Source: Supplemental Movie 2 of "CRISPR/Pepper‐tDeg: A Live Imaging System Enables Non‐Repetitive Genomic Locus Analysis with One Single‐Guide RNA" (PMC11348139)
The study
The authors build a labelling system for chosen DNA sites in living human cells. Nuclease-dead Cas9 (dCas9) and a guide RNA bind the site; the guide carries a Pepper RNA aptamer that binds a fluorescent protein fused to a degron (tDeg), designed to be degraded unless bound to Pepper. They compare it with the conventional MS2-MCP system, whose fluorescent tag is always on.

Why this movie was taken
To follow individual telomeres over time. HEK293T cells carry a telomere-targeting guide RNA with both MS2 and Pepper loops, so the same telomeres can be labelled with MCP-BFP (the companion Movie 1) and mNeonGreen-tDeg (this movie). Single panel, shown in grey: bright spots report mNeonGreen-tDeg, intended to mark telomeres. Dashed circles mark three telomeres chosen for tracking. Confocal, 60 frames, 3.313 s apart; printed clock 0 to 195 s. Scale bar 5 µm. The match to Movie 2 rests on the caption and file order; the channel is not labelled in the frames.

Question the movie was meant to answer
How do individual labelled telomeres move, if at all, over about three minutes?

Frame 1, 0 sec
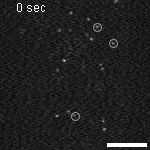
Telomeres, the TTAGGG-repeat caps of chromosomes, here carry dCas9 and its guide RNA. Because the target repeats in tandem, many complexes can load side by side on one telomere, and the guide's Pepper loops gather enough mNeonGreen-tDeg to form a spot. Pepper binding should shield the degron, while unbound protein goes to the proteasome (PMC10831063), so the reporter should light up mainly where guide RNA is concentrated. In other cell lines, telomeres make slow, localized, subdiffusive movements because the surrounding chromatin holds them back (PMC4560783). The movie asks how far three circled telomeres wander in about three minutes.

At the start, roughly 15 to 20 discrete foci stand out from a very dim surround, as expected if little free reporter survives, although display contrast could also darken it. HEK293T cells have far more chromosome ends than this, so one optical section probably catches only some. Foci differ in brightness, probably through repeat length, dCas9 occupancy or depth in focus; the lowest circled one is barely visible. Some lie 0.5 to 0.75 µm apart, perhaps neighbouring ends or replicated sisters. No nuclear edge shows here, but in the companion Movie 1 of the same field MCP-BFP outlines one oval nucleus holding the circled telomeres and most other foci. The top-edge focus lies more than 1 µm outside it, in cytoplasm, without MCP-BFP signal, so it is probably not a telomere. A single frame cannot show motion.

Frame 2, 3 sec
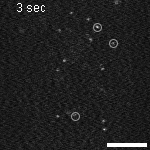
The telomeres stay almost in place over this first 3 s step, as expected for chromosome ends tethered in a chromatin polymer. Most foci, including the three circled ones, shift by less than about 0.1 µm. The focus below and left of the uppermost circle shifts by about 0.1 µm, but each dim spot can be placed only to about 0.03 µm along each axis, so differences between foci over one step are what error alone would give and do not establish real motion.

Brightness changes more than position: the uppermost circled telomere brightens, the brightest central focus dims, and several faint foci nearly vanish. These opposite changes do not fit uniform bleaching or reporter degradation. The spots contain so little light that photon-counting noise alone gives swings of this size from frame to frame, so no change in the label or in a telomere's depth is needed to explain them.

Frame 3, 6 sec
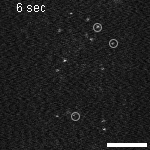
The telomeres still hold their places after a second step, which fits chromosome ends confined by surrounding chromatin. The two upper circled telomeres shift by about 0.1 µm in roughly opposite directions, but these steps are only about two to three times the error on one position, the largest among a dozen foci, and do not show independent movement. The lowest circled telomere is too faint to place reliably.

The brightness changes are partly reversible. The central telomere that dimmed at 3 s is bright again, while the uppermost circled telomere dims. Recovery within about 3 s argues against lasting loss of dCas9 or mNeonGreen-tDeg and is what photon noise on weak spots produces. The focus at the top edge almost disappears too, but it lies in the cytoplasm and probably reports something other than a telomere, so its dimming says nothing about telomere label.

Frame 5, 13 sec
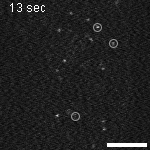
The telomeres stay local for another 6 to 7 s: none of the foci that can be followed travels away, and most end within about 0.1 µm of where they were. The middle circled telomere shifts slightly toward the centre of its circle, and the focus left of the lowest circle moves by a similar small amount. These shifts are near the localization error, so they fit local jiggling of chromatin without proving it.

The lowest circled telomere brightens near 9 s and then almost fades out, while its left neighbour ends brighter than before. Opposite changes within seconds are probably photon noise on weak spots rather than degradation of mNeonGreen-tDeg. They also leave gaps in the lowest telomere's track, so its position now is uncertain. The top-edge focus becomes visible again, but as it sits in cytoplasm it cannot test whether telomeres keep their label.

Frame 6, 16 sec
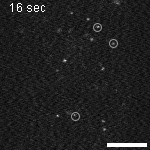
The telomeres remain local over this 3 s step: all the foci that can be followed, including the two upper circled ones, end within about 0.1 µm of their previous positions. Several shift slightly to the right, by about 0.02 µm in the middle of the group, so part of this displacement could be shared movement of the nucleus or stage. Individual chromatin motion would have to be measured after subtracting it.

The telomere left of the uppermost circle fades into a weak, broader patch, as photon noise can do to a dim spot. The lowest circled telomere is perhaps faintly detectable off-centre in its circle, too weak for a reliable position. With some foci gaining and others losing signal, uniform bleaching or degradation of mNeonGreen-tDeg explains this poorly. The top-edge focus brightens again, but it is cytoplasmic and does not bear on the telomeres.

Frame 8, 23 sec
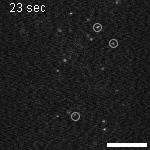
The telomeres stay local for another 6 to 7 s: those that can be followed again end within about 0.1 µm of where they were. Their small shifts no longer share a direction. The upper-left focus moves left, while the blurrier one below it moves slightly right, so the shared movement suggested at 16 s is not evident over this interval. These shifts remain close to the localization error.

The lowest circled telomere is faint but detectable at nearly the same off-centre point at 16, 19 and 23 s. Repeated noise is unlikely to do that, and Movie 1 shows MCP-BFP at the same point, so this is one dim telomere whose label persists. The faint neighbour of the focus below the uppermost circle sharpens again; it carries strong MCP-BFP in Movie 1, so it is also a telomere, dim here in mNeonGreen-tDeg. The brightest central focus dims only after 19 s. The uppermost circled telomere looks elongated now but was rounder at 19 s, so noise or motion during the scan is as likely as two sister telomeres separating.

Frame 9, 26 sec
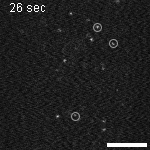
The telomeres remain local over this 3 s step. The two upper circled ones and the central focus stay within about 0.05 µm, while the one below and left of the central focus appears to shift by about 0.1 µm. It is dim now, so its shift is not secure evidence of motion.

The uppermost circled telomere is compact again, so its elongation at 23 s was probably noise or motion during the scan; sister telomeres separating would be expected to stay apart. The lowest circled telomere is detectable at the same off-centre point for another frame, strengthening the case that it is a real, dim, labelled site.

Brightness still changes independently: the focus below and left of the central one fades sharply, while the left neighbour of the lowest circle and the focus below the uppermost circle brighten. Photon noise can produce such uncoordinated, one-frame changes, but the fading telomere must recover to make label loss there unlikely.

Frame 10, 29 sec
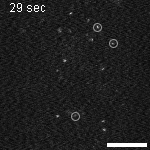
The telomeres stay local over another 3 s step, with the uppermost circled one and the central focus almost fixed. The middle circled telomere shifts left by about 0.05 µm. In the pair at lower right, about 1 µm apart, the upper telomere shifts left by just under 0.1 µm while the lower one barely moves. Stage drift cannot change their spacing, but localization error on two dim spots can, so this is not yet evidence of chromatin moving between them.

The telomere below and left of the central focus partly recovers close to its earlier position, which makes label loss there unlikely and favours photon noise. The lowest circled telomere is barely detectable, leaving another gap in its track. A faint patch shows to the right of the blurred upper-left telomere, where one was also faintly visible at 0 and 16 s. It is probably a dim labelled site near the detection limit rather than a telomere newly entering the optical section.

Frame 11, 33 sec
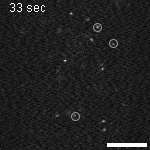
The telomeres stay local over this step, and some of the last small displacements partly reverse. The upper member of the lower-right pair shifts back right by about 0.05 µm, and the middle circled telomere moves slightly down and right after its earlier leftward shift. Back-and-forth steps like these fit a locus held by its surrounding chromatin, but localization error makes positions scatter and return in the same way. The uppermost circled telomere keeps its position while its spot broadens.

The central telomere sharpens while the one below and left of it fades again, close to its old position, and the upper-left telomere weakens into a diffuse patch, a mix that photon noise explains without any change of label. The patch to the right of that upper-left telomere drops below detection, as expected of so dim a site. The faint spot about 0.5 µm above the focus right of centre, already present at 0 s, shows again in the same place, so it is probably a neighbouring telomere or replicated sister. The lowest circled telomere is faintly detectable again off-centre, supporting a retained label.

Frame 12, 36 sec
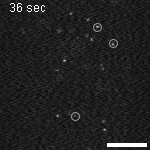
The telomeres remain local over this step. The central telomere and the one below and left of it both shift left by roughly 0.1 µm, the latter also moving slightly up, while the focus right of centre stays put or moves marginally the other way. That could be chromatin moving together locally rather than stage drift, but it is one step near the localization error.

The faint spot above the focus right of centre persists at almost the same place and sharpens, so it is probably a neighbouring telomere, or a replicated sister, about 0.5 µm away. MCP-BFP marks the same point in Movie 1, which supports a guide-bound site. Its brighter partner dims, as photon noise could produce.

The two upper circled telomeres brighten, the middle one clearly, and the telomere below and left of the central focus recovers again, which further weakens label loss there. The lowest circled telomere fades below reliable detection, leaving another gap in its track.

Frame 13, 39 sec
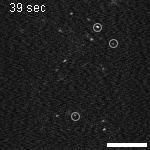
The telomeres remain local over this step, with the uppermost circled one and the focus below it almost fixed. The central focus and a few upper ones shift right by up to about 0.1 µm, while the lower-right pair moves slightly left. A rigid sideways drift cannot produce both; localization error probably can, and slight nuclear rotation or local chromatin jiggling would need to persist to be distinguished from it.

The uppermost circled telomere is now the brightest focus, whereas the middle circled one falls from a clear spot to a faint patch within 3 s. With so few photons per spot, noise is a likelier cause than label loss, but recovery must be seen. The lowest circled telomere reappears off-centre, again supporting a retained label despite gaps in its track.

The spot above the focus right of centre weakens, but a site this dim is expected to drop in and out of detection, so this does not count against a neighbouring or sister telomere.

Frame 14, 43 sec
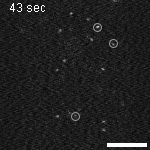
The telomeres stay local over this step, but the lower ones move slightly together. The left neighbour of the lowest circle and both members of the lower-right pair shift down by about 0.1 µm, while the uppermost circled telomere and the focus below it barely move. Uniform stage drift cannot explain this; regional chromatin movement or slight nuclear deformation could, as could localization error, and the shared shift must continue to count as a trend.

The middle circled telomere recovers as a small spot close to its earlier position, passing the test set at 39 s and making label loss there unlikely. The telomere below and left of the central focus and the one right of centre also brighten, while the lowest circled telomere fades to a blur at its usual off-centre point. Photon noise on dim, stably labelled sites accounts for this.

The spot above the focus right of centre drops below detection for this frame, leaving its partner alone; the site itself is still marked by MCP-BFP in Movie 1.

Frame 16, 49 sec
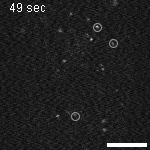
The telomeres remain local over these 6 to 7 s, and the shared downward shift of the lower ones at 43 s did not become a trend. The left neighbour of the lowest circle and the upper member of the lower-right pair move back up by a little over 0.05 µm, as localization error or elastic recoil of chromatin would produce. The uppermost circled telomere shifts left by just under 0.1 µm.

The faint spot about 0.5 µm above the focus right of centre returns at 46 s and persists at 49 s near its earlier place, as expected of a dim neighbouring or sister telomere. Another faint spot on its left appears only at 49 s and could be noise.

The lowest circled telomere is briefly compact at 46 s, then almost fades, while the lower-right pair brightens and then blurs. Such quick reversals favour photon noise over label loss. The telomere below and left of the central focus fades again.

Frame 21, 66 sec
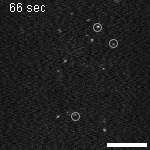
The telomeres and their nucleus shift slightly together over this longer gap of about 16 s. The group moves right and down by just under 0.1 µm, and individual foci end within about 0.15 µm of where they began. The circled telomeres share this shift, so most of it is nuclear or stage movement rather than chromatin motion. Once shared movement is set aside, what remains is mainly localization error. That error dominates single 3 s steps, so comparing them with this longer interval cannot test free diffusion against tethering.

The central telomere nearly vanishes at 62 s and is clear again at 66 s, a one-frame drop that photon noise can give. Averaged over several frames it is also weaker than before 49 s, and its MCP-BFP falls too in Movie 1, so it has probably sunk a little out of focus. The uppermost circled telomere ends brighter than at 49 s. The lowest circled telomere is distinct at 53 s, then mostly faint. A dim patch on its upper left recurs in most frames and has a weak MCP-BFP counterpart, so it may be another labelled site.

The extra spot left of the focus right of centre did not persist, so it was probably noise; the one above fades again.

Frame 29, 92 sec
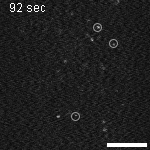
The telomeres stay local over a further 26 s: the three circled ones and most others that can be followed end within about 0.1 µm of where they started, typically about 0.05 µm. No chromosome end travels, which fits tethering by chromatin, but displacements this small are mostly localization error, so they cannot exclude slow diffusion. Since the start the whole set has crept about 0.1 µm right and down.

Some telomeres really do change depth. Averaged over several frames, the focus right of centre and the lower member of the lower-right pair lose about a third of their signal between roughly 66 to 80 s and 83 to 96 s, and their MCP-BFP in Movie 1 drops by a similar fraction. A loss shared by two separate labels on the same guide is probably local movement or nuclear tilt out of focus, although loss of dCas9 itself could look the same. Neighbouring upper telomeres change little, so this is not uniform bleaching. The single-frame swings, such as the upper-left telomere sharpening at 76 to 79 s, are no larger than photon noise.

The lowest circled telomere ends compact near its usual off-centre point, showing its label persists. The faint spot above the focus right of centre recurs, as expected of a dim neighbouring telomere.

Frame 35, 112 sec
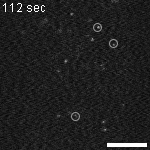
The telomeres stay local for another 20 s. The two upper circled ones end within about 0.05 µm of where they were, and the central telomere and the left neighbour of the lowest circle end about 0.1 µm away. Remaining displacements are close to localization error, so they fit chromosome ends held by chromatin without measuring how tightly.

The central telomere strengthens by 109 to 112 s without changing place. Averaged over several frames its signal rises by about a third, and MCP-BFP on the same telomere rises too, so it has probably moved back toward the focal plane. This weakens bleaching as the cause of its earlier dimming. A small telomere well to the upper left of the uppermost circle is clear again at 112 s, but its average barely changes. The left neighbour of the lowest circle dims at 106 s, brightens at 109 s and dims again; like other single-frame swings this fits photon noise and is too quickly reversible for dCas9 loss or reporter degradation.

The lowest circled telomere fades near its usual point, again limiting its track.

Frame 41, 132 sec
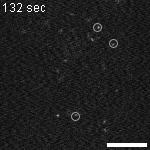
The telomeres stay local for another 20 s. The uppermost circled one and the lower member of the lower-right pair end almost where they were, the middle circled one within about 0.1 µm, and the central one and the left neighbour of the lowest circle about 0.1 µm away. Nothing that can be followed travels, although displacements this small remain close to localization error.

The top-edge patch appears about 0.4 µm farther right at 132 s. It lies in cytoplasm outside the nucleus, is broader than the telomeres and carries no MCP-BFP, so its greater movement probably belongs to a vesicle or granule and does not make it a less constrained telomere. Faint spots on the lower right also appear at two places about 2 µm apart, near 112 to 115 s and then 125 to 132 s. MCP-BFP marks both places in Movie 1, so these are probably two dim telomeres rather than one jumping.

Several foci end dimmer, but the left neighbour of the lowest circle brightens. The lowest circled telomere sharpens near 119 to 122 s, then fades at its usual point, so its label persists.

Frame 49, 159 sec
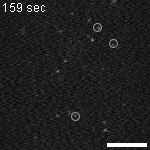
The telomeres stay local for another 26 s. The middle circled telomere and the one below and left of the central focus end close to where they were, and most others within 0.1 µm. The uppermost circled telomere appears about 0.13 µm toward the lower right at 159 s, but its spot is dim then. In the frames on either side it lies about 0.1 µm higher, and MCP-BFP on the same telomere shows no such step in Movie 1, so most of this is localization error. The top-edge patch is back to the left; a cytoplasmic granule can shift like this without bearing on the telomeres.

Several telomeres, including the central and middle circled ones, look weak at 145 s and regain signal by 149 s. Taken over all the bright telomeres, the dip is no deeper than independent noise gives, so a shared change in depth is not supported. By 159 s the central telomere fades again while the one below and left of it brightens, so uniform bleaching explains little of these short changes. The lowest circled telomere remains faintly detectable, showing that its label persists.

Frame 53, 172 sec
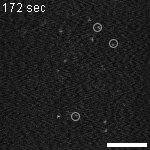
The telomeres stay local for another 13 s, consistent with chromosome ends held in a chromatin polymer. The central and middle circled ones end almost where they were. The left neighbour of the lowest circle moves about 0.15 µm. The lower-right pair looks slightly farther apart, but its spacing scatters between about 0.95 and 1.15 µm from frame to frame around a steady 1.05 µm, as localization error on two dim spots would do, so no separation is established.

The uppermost circled telomere brightens by 162 s and peaks at 168 s, staying right of its circle's centre. Other telomeres have crept right by a similar amount since the start, so this offset mostly follows the nucleus or stage rather than independent chromatin motion.

The faint spot about 0.5 µm above the focus right of centre is detectable from 162 to 172 s, again near the place marked by MCP-BFP, as expected of a dim neighbouring or sister telomere. The lowest circled telomere is compact at 168 s, then fades, which photon noise explains better than label loss.

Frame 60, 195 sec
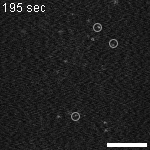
The telomeres stay local to the end of the movie, as expected for chromosome ends held by chromatin: over these last 23 s, most that can be followed finish within about 0.1 µm of where they were. The uppermost circled telomere keeps its slight offset right of its circle's centre. The other telomeres have crept right by the same 0.15 µm since the start, so this offset is mostly shared nuclear or stage movement. The middle circled telomere is different: it has dropped about 0.2 µm in its circle without following the rightward creep, and MCP-BFP on the same telomere moves in a similar direction relative to the nucleus, so about 0.1 µm of real movement of its own is likely. The spacing of the lower-right pair is unchanged.

The lowest circled telomere is compact again at its usual place near the top of its circle, so its label has lasted over three minutes. Nearly all the brighter telomeres end dimmer than they began, by about a third on average, which probably combines bleaching with some telomeres leaving focus.

Overall, the movie supports small, local telomere motion without sustained travel, but most visible displacement is shared creep plus localization error.

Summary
In this system, dCas9 loads many Pepper-bearing guide RNAs onto tandem telomere repeats. They should gather and stabilise mNeonGreen-tDeg, while unbound reporter is degraded (PMC10831063). The companion Movie 1 shows the same nucleus with always-on MCP-BFP. Measured above the level outside the cell, spots here exceed nucleoplasm about 40-fold, against about 3-fold for MCP-BFP, whose brightest spots saturate. This fits degradation of free reporter, without directly showing degradation.

Roughly 15 to 20 foci are visible at 0 s, and most that can be followed keep their arrangement to 195 s. Nearly all also carry MCP-BFP; the top-edge focus does not and lies in cytoplasm, so it is probably no telomere. Telomeres creep right and down together, about 0.1 µm by 92 s and 0.18 µm by the end. Single-frame flicker has the size of photon noise and is not shared with MCP-BFP, so it reports neither label loss nor depth. Slower changes sometimes are shared: the central telomere weakens by 66 to 92 s and strengthens by 112 s in both labels, probably through depth.

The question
Partly answered. From the first to the last 30 s or so, the uppermost, middle and lowest circled telomeres move 0.15, 0.18 and about 0.19 µm, and none travels across the nucleus. Most of this is shared creep. Relative to the nucleus, the uppermost and lowest move about 0.05 µm and the middle about 0.1 to 0.15 µm. Each dim spot is placed only to about 0.03 µm per axis, so 3 s steps are almost all error. Motion common to both labels, after removing shared movement, averages about 0.03 µm over 17 s and 0.06 µm over 133 s. It grows slowly, without a clear plateau, somewhat less than free diffusion predicts. That fits the subdiffusion reported for telomeres in cultured HEK293T cells (PMC6225728), but nine telomeres from one nucleus cannot fix the mechanism. One optical section cannot measure motion in depth.

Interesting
1. The middle circled telomere, near the nuclear edge, moves apart from its neighbours in both labels. Slow nuclear deformation or local chromatin motion could cause this. Moderate confidence that it is real, low in the cause; track an envelope marker and many telomeres, with fixed cells for localization error.

2. Telomere signal falls by about 35% over the movie, more in some telomeres (central, right of centre) than others. The right-of-centre one and the lower of the lower-right pair also dim in MCP-BFP, so focus change probably contributes beside bleaching. Moderate confidence in the dimming, low in the cause. Vary laser dose, take z-stacks, and bleach single telomeres to measure reporter exchange.

3. Averaging the frames reveals weak reporter in round bodies that MCP-BFP fills strongly, probably nucleoli. A similar Pepper-tDeg system barely showed nucleolar signal (PMC10831063). Guide RNA held there could protect some reporter, or the other channel could leak in. Moderate confidence in the signal, low in the cause; test with a nucleolar marker, single-label cells and a guide without Pepper.

4. Movie 1 prints 1 s per frame and this movie 3.3 s, yet slow movements match frame for frame. The two were probably recorded together, so one clock may be wrong and all rates depend on which. Moderate confidence; check the acquisition metadata.

